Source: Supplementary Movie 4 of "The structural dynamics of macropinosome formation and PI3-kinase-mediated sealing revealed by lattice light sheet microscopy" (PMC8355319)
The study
The authors film living mouse macrophages in 3D to relate movements of the plasma membrane to PI3-kinase (PI3K) activity during membrane ruffling and macropinocytosis, the uptake of extracellular fluid into large vesicles called macropinosomes.

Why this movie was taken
It shows part of a fetal liver macrophage from the side (90-degree tilt); no drug or acute stimulus is stated for this cell. The blue-grey mesh is the surface computed from a plasma membrane marker (Mem-mNG, mNeonGreen with the Lck membrane signal). Inside it, the magenta-hot colour scale (brighter, towards white, means more signal) shows AktPH-mSc, a probe that binds PIP3 and PI(3,4)P2 and is used to report PI3K activity. Single panel; the region is 21 x 19 x 15 µm, about 6.25 s per frame, with a printed clock from 00:00 to 10:17 (min:s). The sequence plays twice, and the second play includes a pause. No scale bar.

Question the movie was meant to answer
Where and when does the AktPH probe accumulate relative to the changing shape of the plasma membrane?

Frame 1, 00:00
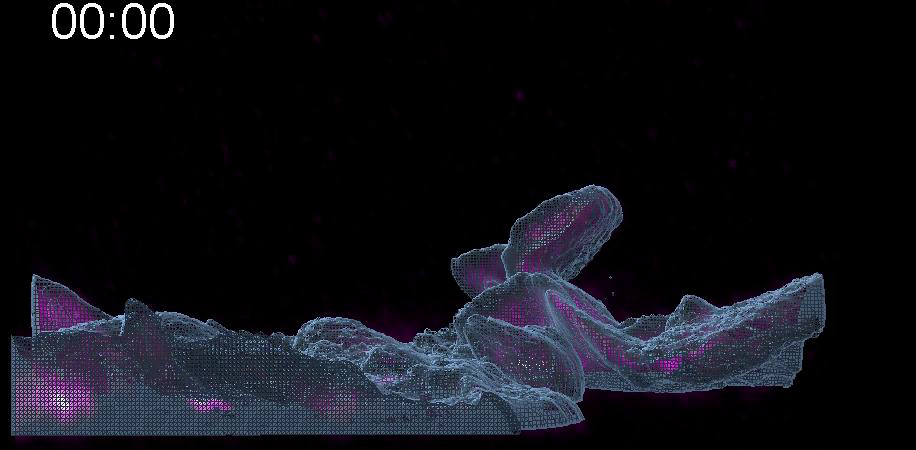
This macrophage is already ruffling as the movie opens, with no stimulus stated, so it is probably sampling its surroundings as macrophages do constitutively. In macrophages generally, branched actin polymerisation pushes the plasma membrane into thin sheets. Some sheets fall back into the cell, while others curve, fold together and fuse, sealing extracellular fluid into a macropinosome. Class I PI3K converts PI(4,5)P2 to PIP3, which phosphatases turn into PI(3,4)P2. These lipids recruit effectors that help remodel actin and close cups. AktPH binds both lipids, so its accumulation reports PI3K activity, while the Mem-mNG surface gives the membrane's shape. The experiment asks whether the lipid signal precedes, accompanies or follows ruffle folding and closure.

Here the cell raises a tall, rounded flap well above its dorsal surface, beside overlapping folds and a long sheet that curves up to form a trough. AktPH is spread moderately through the flap and folds, with a stronger patch low in the trough and the brightest one in the cell body where the imaged region cuts it off. Ruffling therefore coexists with uneven probe signal, but thicker cytoplasm holding unbound probe could contribute. The mesh hides the interior, yet uptake is already under way: a companion view of the same recording (Supplementary Movie 3) shows several round, membrane-bounded vesicles inside the cell, most without AktPH and one still carrying it. One frame cannot show which ruffles will close.

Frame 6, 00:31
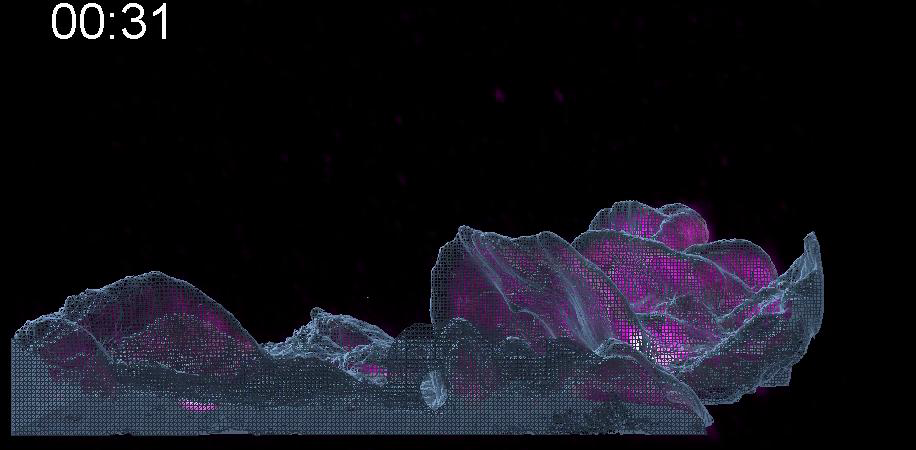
The macrophage replaces its single tall flap with a cup-like cluster of ruffles within half a minute. The flap broadens, then drops behind its neighbours by 00:18, while new sheets rise along the far side of the trough from 00:06 and overlap like petals by 00:31. Such speed fits actin-driven protrusion, though actin is unlabelled. A low sheet in front also advances steadily.

AktPH intensifies in the new sheets as they rise, peaking locally around 00:12 to 00:18, before any closure is visible. By 00:31 its brightest patch lies deep between the walls. PI3K products therefore probably build up while the ruffles are still open, perhaps because the walls limit lipid spread, although overlapping membranes seen in projection could add brightness.

The bright patch in the cell body fades by 00:18 while the cell body stays, so bulk cytoplasm alone explains it poorly; it was probably a transient lipid-rich structure, or one that moved out of the imaged region.

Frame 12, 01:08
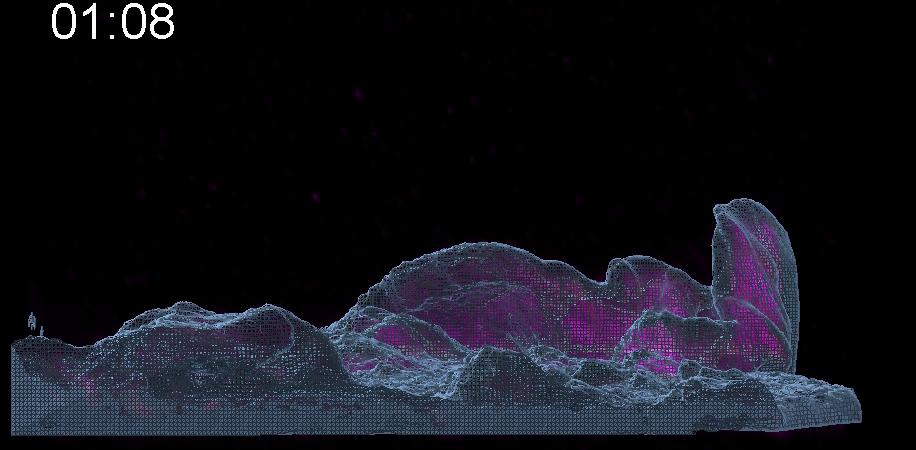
The macrophage concentrates PI3K products on a compartment forming at the base of a folding ruffle, then loses most of that signal within about 20 seconds. AktPH between the walls brightens to a compact maximum around 00:43 to 00:49, while the nearest wall curls around it and a low ridge rises alongside. It dims from 00:56 and is only modest by 01:08. Since the folds still overlap as it fades, overlap alone explains the peak poorly. The mesh hides what lies inside, but the companion view of this recording (Supplementary Movie 3) shows the patch as a ring of membrane roughly 2 µm across from 00:49. It stays round while AktPH on its wall falls by about half by 01:08. The patch is therefore most likely a macropinosome that has just closed or is closing, with phosphatases or falling PI3K activity clearing its lipids. The moment of sealing is not resolved.

The tall rear sheet also carries strong AktPH at its height, then sinks by 01:02, and the cluster flattens. Meanwhile the outer wall rises and widens into a new upright flap with only moderate probe, and the low front sheet keeps advancing. Protrusion therefore continues without probe signal as intense as at the forming compartment.

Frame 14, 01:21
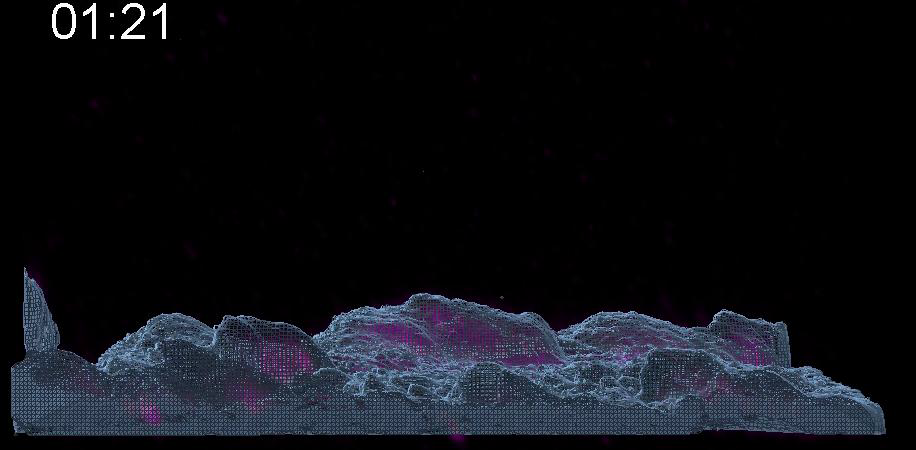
The macrophage pulls down its tallest ruffles in about 12 seconds. The outer flap creases and shortens by 01:14, and by 01:21 only a stub remains, while the broad folds beside it sink into a low, crumpled field. Loss of actin support with membrane recoil probably drives this. AktPH dims as the ruffles fall but persists modestly in the larger folds and at the stub's base. These sheets did not all collapse empty: the companion view (Supplementary Movie 3) shows the earlier ring as a round vesicle, by now about 2.5 µm across, lying beneath the flattening folds. AktPH on its wall keeps falling while its membrane outline stays, as expected of a macropinosome losing PI3K products. An elongated, AktPH-poor body nearby could be another compartment or a folded sheet.

Activity continues elsewhere. In the mound on the opposite side, AktPH builds at the flank by 01:14 and strengthens by 01:21, as a distinct fold emerges over it, so lipid accumulation may accompany or slightly precede folding. Small bright foci deeper in the cell body could be internal vesicles or ventral patches. A narrow spike-like sheet rises at the cut edge with little probe, and the low front sheet keeps advancing.

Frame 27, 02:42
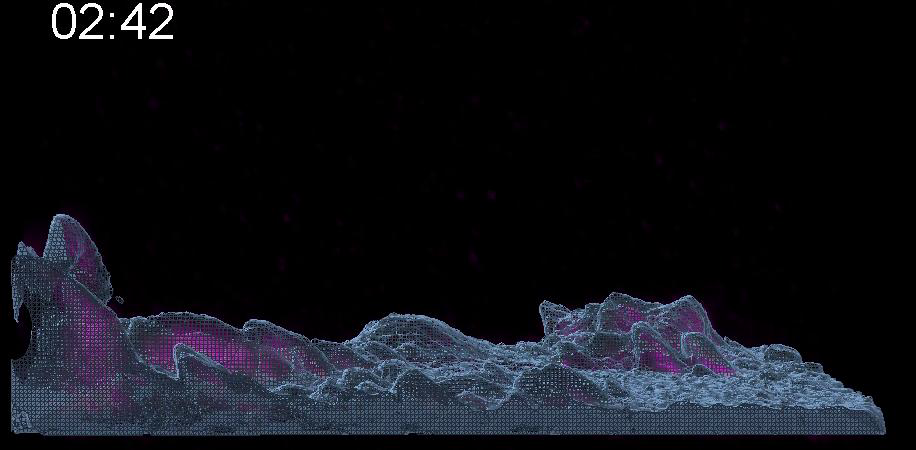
The macrophage passes through a quiet phase, then starts a second wave of ruffling. By 01:33 its folds and edge spike have collapsed, leaving three smooth mounds with only small ruffles toward the sloping margin. The mounds are plasma membrane draped over internal vesicles: the companion view (Supplementary Movie 3) shows a round Mem-mNG outline under each, the larger two about 2.5 to 3 µm across. The one nearest the margin came from the first ruffling wave, and it keeps losing AktPH while vesicle and mound persist, as expected if phosphatases clear a macropinosome's lipids.

Two compact AktPH patches, roughly 1 to 2 µm across, glow inside the cell body beneath nearly flat membrane, so overlapping ruffles cannot explain them. They are probably further macropinosomes, although they lie against the cut face and ventral patches remain possible. The smaller dims steadily from 01:46; the larger stays bright past 02:04.

Between 02:17 and 02:29, a tall sheet appears above that larger patch, partly entering from outside the imaged region. By 02:42 AktPH extends up through its wall and fills a new fold alongside, while folds rebuild near the margin. Signal lies below this site nearly a minute before it protrudes, but an older vesicle underneath explains that at least as well as priming of the ruffle.

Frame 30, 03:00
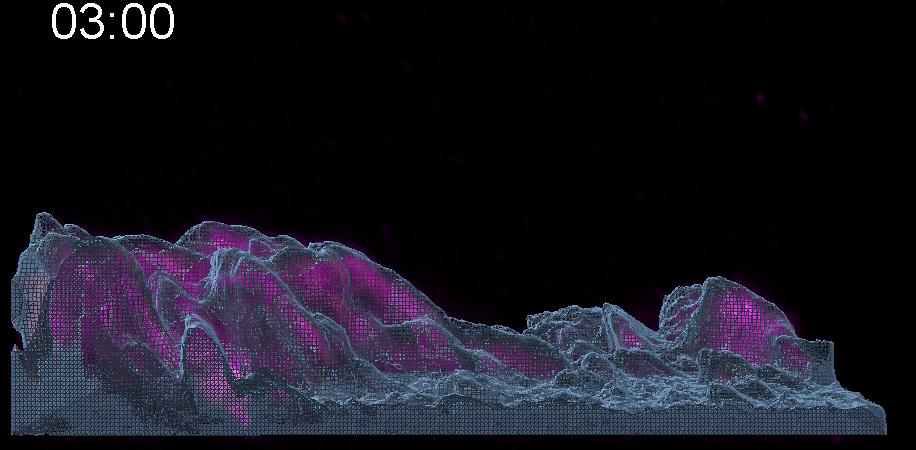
The macrophage escalates its second wave into a broad field of ruffles within 18 seconds. The low mass near the cut edge, where AktPH already formed a band at 02:42, climbs by roughly 2 µm, and several ridges rise in parallel with troughs between them. This rate fits branched actin pushing the membrane, probably sustained by PI3K products recruiting actin regulators. AktPH brightens and spreads through the flanks as they grow, and is strongest in patches on ridge walls and near the base of the front ridge. Stacked folds may exaggerate the increase. The tall edge sheet merges visually into this mass.

Near the margin, the outermost fold enlarges by 02:54 and carries strong AktPH, while the folds behind it dim. The probe-poor dome between the two regions does not sink: it keeps its height until 02:48, then ruffles spread in front of it and hide it, and the vesicle beneath it persists in the companion view (Supplementary Movie 3). A small upright sheet at the far margin rises with little signal, so intense AktPH is not needed for every protrusion. The companion view also shows small, bright AktPH foci appearing among the crowded ridges by 03:00, but none can be identified as a sealed vesicle.

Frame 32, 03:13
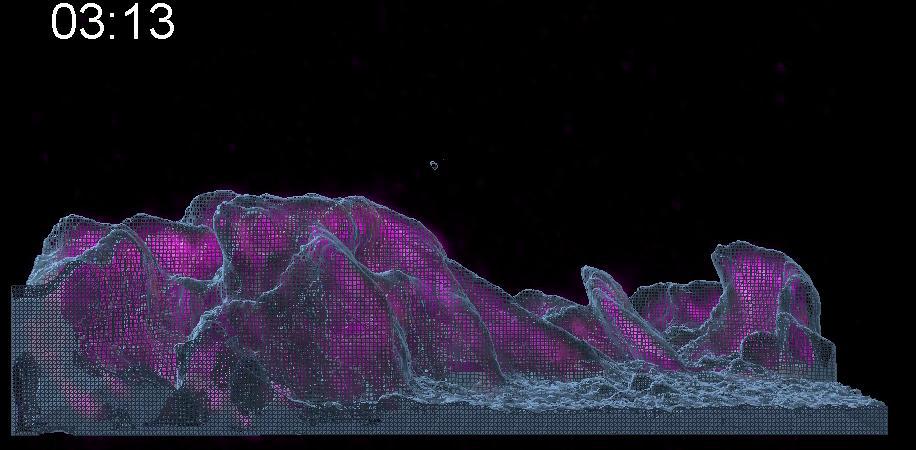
The macrophage turns its ruffle field into larger, overlapping walls that enclose space. In the main mound, the crest rises by less than 1 µm while the front ridge broadens and sweeps toward the margin, covering much of the low membrane ahead and absorbing the small ridge at its base. Growth has therefore shifted from lifting to spreading, probably as branched actin pushes along the sheet edges. AktPH extends across these walls and stays strongest in the trough near the cut edge and along the upper flank. The patch at the front base fades as its ridge merges, so strong signal there was short-lived.

Some of this folding ends in uptake. In the companion view (Supplementary Movie 3), the walls cross into a mesh of pits, with compact AktPH-rich bodies among them near the cut edge, and the authors place a membrane closure into a macropinosome between 03:07 and 03:13. From the side the walls hide that event.

Near the margin, the outermost fold grows upright and its tip bends back toward the cell, while a blade-like sheet rises opposite. AktPH strengthens in the wall between them, giving an open, cup-like arrangement with lipid-rich walls. The edge sheet meanwhile sinks, so protrusion and retraction run side by side.

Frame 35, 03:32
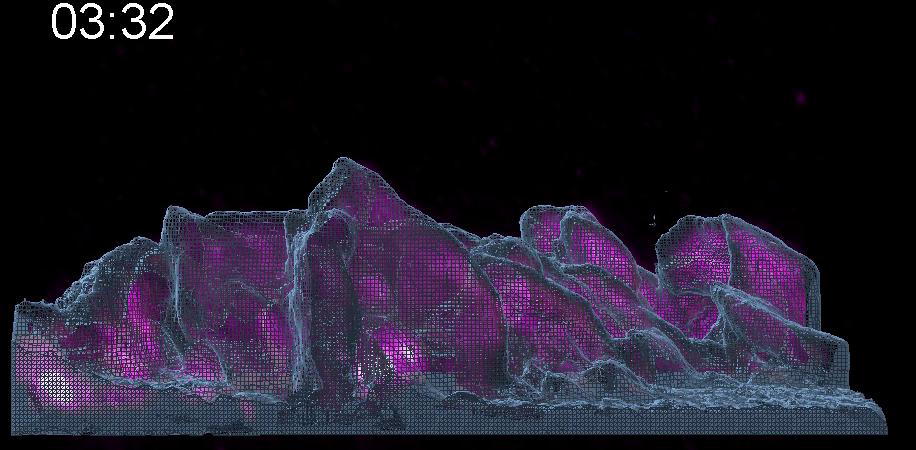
The macrophage loads a newly internalised macropinosome with PI3K products at the base of its main ruffle mass while the walls around it keep folding. At the foot of the front wall, AktPH is only slightly raised at 03:19, jumps to a compact, roughly 1 µm maximum by 03:25, then shrinks into two weaker foci by 03:32. A jump this local is hard to explain by thicker cytoplasm or stacked folds. The authors mark 03:25 as AktPH recruitment after closure, about 12 seconds after the closure they report, and the companion view (Supplementary Movie 3) shows a pair of small, round AktPH-rich bodies here. PI3K products therefore rise above the level in the ruffle walls once the compartment has formed, although the mesh in this view does not show its outline.

A second strong patch builds low in the cell body at the cut edge as the ruffles above sink. In the companion view it is a cluster of AktPH-rich round bodies, partly cut by the region, so several macropinosomes probably form there together.

Protrusion meanwhile fills the gap toward the margin. The blade-like sheet grows by more than 1 µm into paired lobes, and overlapping ridges rise beside it, all with AktPH throughout. The marginal fold broadens, narrowing the open space between these lipid-rich walls, but they have not visibly fused.

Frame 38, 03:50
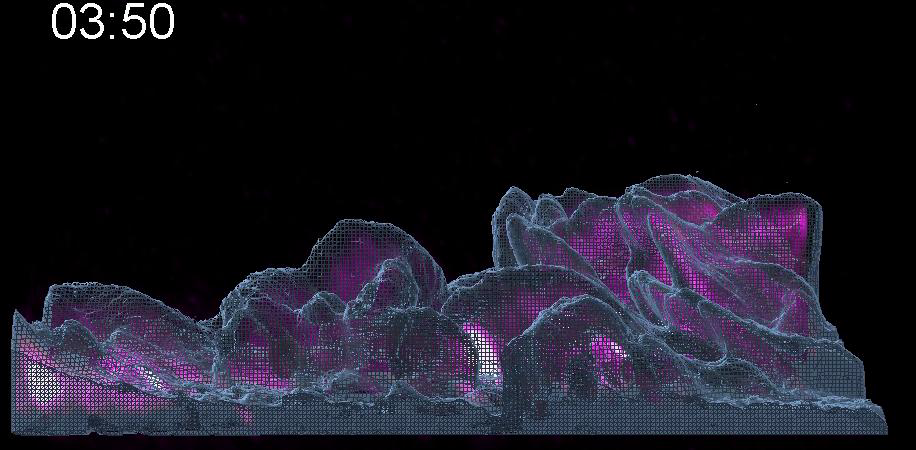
The macrophage takes down its main ruffle mass and leaves macropinosomes along its foot, while the folds near the margin keep building. The side toward the cut edge sinks first. By 03:50 the front wall and its upright pleat have crumpled into low lobes, and the crest has dropped by about 1.5 µm, mostly in the last 6 to 12 seconds. AktPH dims with these walls, so both lipid signal and actin support are probably waning, though thinner folds would also look dimmer.

PI3K products concentrate instead at the foot of the collapsing mass. The earlier base focus fades by 03:38 as another appears closer to the margin. That second patch stays bright beneath a small fold that rises by 03:44 and becomes an arch by 03:50. Beside it, a crescent over 1 µm tall brightens sharply along the edge of a rounded lobe. In the companion view (Supplementary Movie 3) these signals belong to a row of compact, rounded AktPH-rich bodies, with another ring nearer the margin and a cluster of rings at the cut edge. They are therefore most likely new macropinosomes, each gaining and losing lipid on its own schedule, and the crescent is the uncovered side of one.

Toward the margin, AktPH-containing lobes rise and overlap like leaves, crowding the former gap without visible fusion.

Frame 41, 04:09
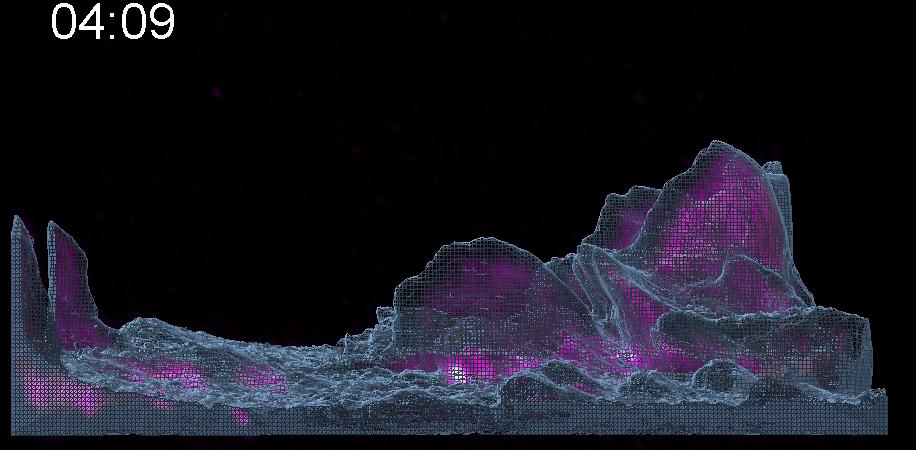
The macrophage finishes dismantling its main ruffle mass by 03:57, leaving crumpled, low membrane, while PI3K products reach a brief maximum on a macropinosome at the foot of the surviving lobe. There the AktPH crescent becomes a compact, roughly 1 to 1.5 µm disc at 03:57, as the fold in front falls away and uncovers it. The signal spreads by 04:03 and shrinks to a small focus by 04:09, although the lobe above persists and grows slightly. The authors mark 03:57 as recruitment after closure, and the companion view (Supplementary Movie 3) shows compact AktPH-rich bodies here beside a larger, hollow one. The decline within about 12 seconds fits phosphatases clearing lipids from internalised membrane. The neighbouring arch also collapses.

Near the margin, a broad wall grows about 1 µm into a peaked sheet by 04:03. Its AktPH peaks earlier, at 03:57, then declines as growth stops. Pleats beside it press together, with a transient basal patch.

At the cut edge, two sheets rise about 2 µm over the persistent but now dimming patch. That patch is a cluster of AktPH-carrying rings in the companion view, so its earlier signal is better explained by recent uptake than by preparation for these sheets.

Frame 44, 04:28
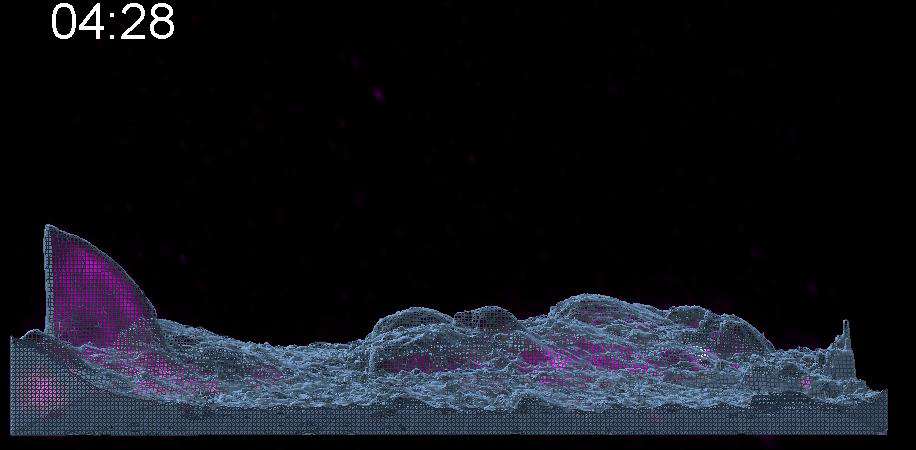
The macrophage ends its second ruffling wave near the margin and is left with a group of macropinosomes under the flattened membrane. The tall peaked wall sinks by almost 4 µm over 19 seconds, its AktPH dimming mainly after 04:15, while the lobe beside it stands until 04:22 and then drops more than 1 µm in one frame. Loss of actin support with membrane recoil could explain both. The lobe's basal focus is gone by 04:15 although its wall still carries AktPH at 04:22, so PI3K products on the internalised membrane turned over separately from those in the wall.

Between the pressed pleats, AktPH strengthens briefly at 04:15, then spreads into a patchy band beneath membrane that settles into low mounds. Once the ruffles are down, the companion view (Supplementary Movie 3) shows what lies below: four round vesicles about 2 to 3.5 µm across by 04:28. One has AktPH all round its wall and accounts for much of the band; the others have little or none and include older vesicles. The wave therefore did trap fluid, and vesicles side by side carry different amounts of PI3K product.

At the cut edge, the outer sheet disappears by 04:22, while its partner broadens into a sail about 2.5 µm tall and gains AktPH as it grows, above a patch that still persists.

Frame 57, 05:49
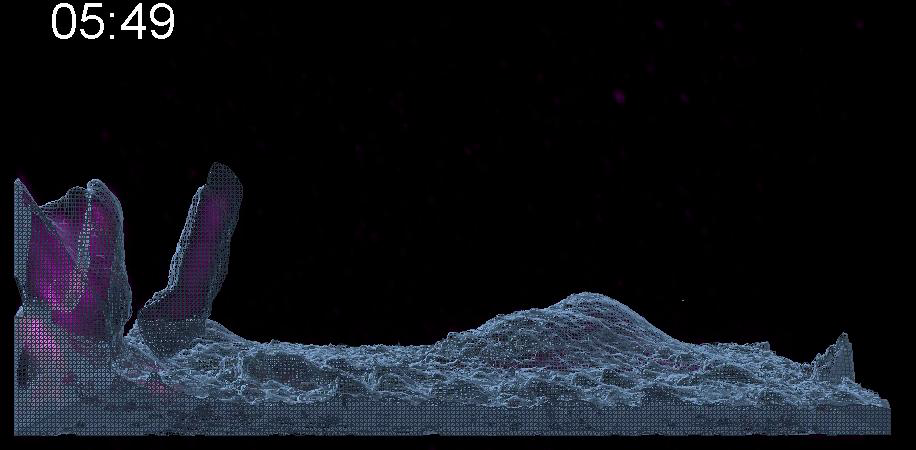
The macrophage now puts its ruffling into one site at the cut edge, while the macropinosomes it has already taken in lose their lipids and fuse. The sail roughly doubles in height to over 6 µm by 05:36, carrying AktPH throughout. A secondary fold climbs its face by 04:53, and the walls curl around a cavity by 05:24, whose mouth puckers to a small gap by 05:36. AktPH builds at the tower's base from 05:12, before that narrowing. A separate bright arc at the tower's foot at 05:24 is, in the companion view (Supplementary Movie 3), an AktPH ring about 1.5 µm across that fades over the next half minute, most likely a small macropinosome.

By 05:49 the tower drops over 2 µm and a separate blade about 4 µm tall stands beside it, newly grown or split from the wall. A dark void beside the persistent basal signal could be a macropinosome lumen, but the region cuts through it.

Near the margin, the separate mounds merge into one smooth dome as AktPH fades. In the companion view the four vesicles beneath join one after another, at about 04:59, 05:24 and 05:36, leaving a single two-lobed vesicle. The AktPH-rich one loses over half its wall signal between 04:28 and 04:59, so lipid clearance and fusion overlap in time.

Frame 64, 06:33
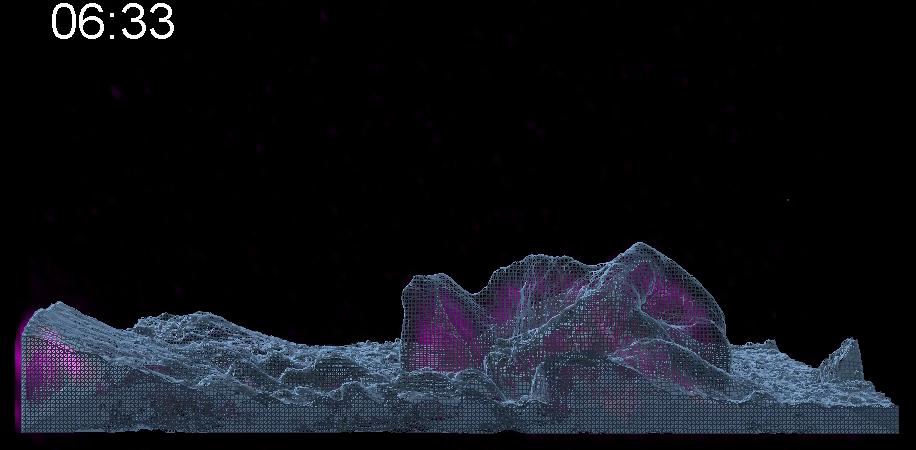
The macrophage dismantles the cut-edge tower and starts a third ruffling wave near the margin. By 06:01 the tower has dropped about 2 µm and the blade, still over 3 µm tall at 05:55, is gone, which suggests abrupt loss of actin support. AktPH beneath them does not fade with the walls. It arcs around the dark void at 05:55, then peaks at 06:14 to 06:20 under a smooth mound before dimming. In the companion view (Supplementary Movie 3) it is a rounded compartment with an AktPH-rich wall, cut in half by the edge of the region, so it is probably a large macropinosome whose lipid signal outlasts the ruffle that formed it.

The smooth dome near the margin stays probe-poor while the two-lobed vesicle beneath it rounds up by 06:33, probably as its fused membrane relaxes toward a sphere.

In front of that dome, small folds appear with only weak AktPH by 06:14. A side wall then grows to roughly 2.5 µm by 06:26, and a scalloped sheet fills the space beside it by 06:33. AktPH intensifies in these walls as they rise, so here PI3K activity largely accompanies protrusion rather than clearly preceding it. The overlapping walls form troughs, but none has visibly sealed.

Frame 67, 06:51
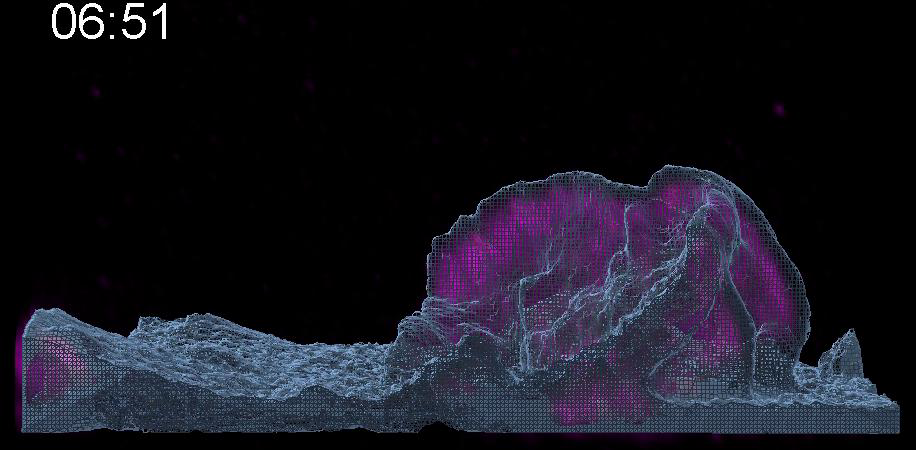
The macrophage expands its third wave into the broadest wall of this sequence so far, a curved sheet that backs a deep, open trough. In 18 seconds the crest climbs nearly 2 µm and the outer edge advances about as far toward the margin, roughly 0.1 µm per second, which fits actin-driven protrusion. The smaller side wall sinks or merges into its base by 06:45.

AktPH fills most of the growing wall by 06:45, but its upper rim, roughly the outermost 0.3 µm, stays probe-poor. PI3K products may therefore build up behind the advancing edge, although a rim this thin would also look dim. In front, the sloping ridge crumples into pleats while a steep, rib-like fold develops at its outer end, perhaps stiffened by actin. AktPH strengthens between this rib and the ridge, and a patch spreads beneath it. In the companion view (Supplementary Movie 3) this signal is still irregular rather than ring-shaped, which fits the bases of forming cups. The large trough is open, so PI3K products gather at its foot before it could close.

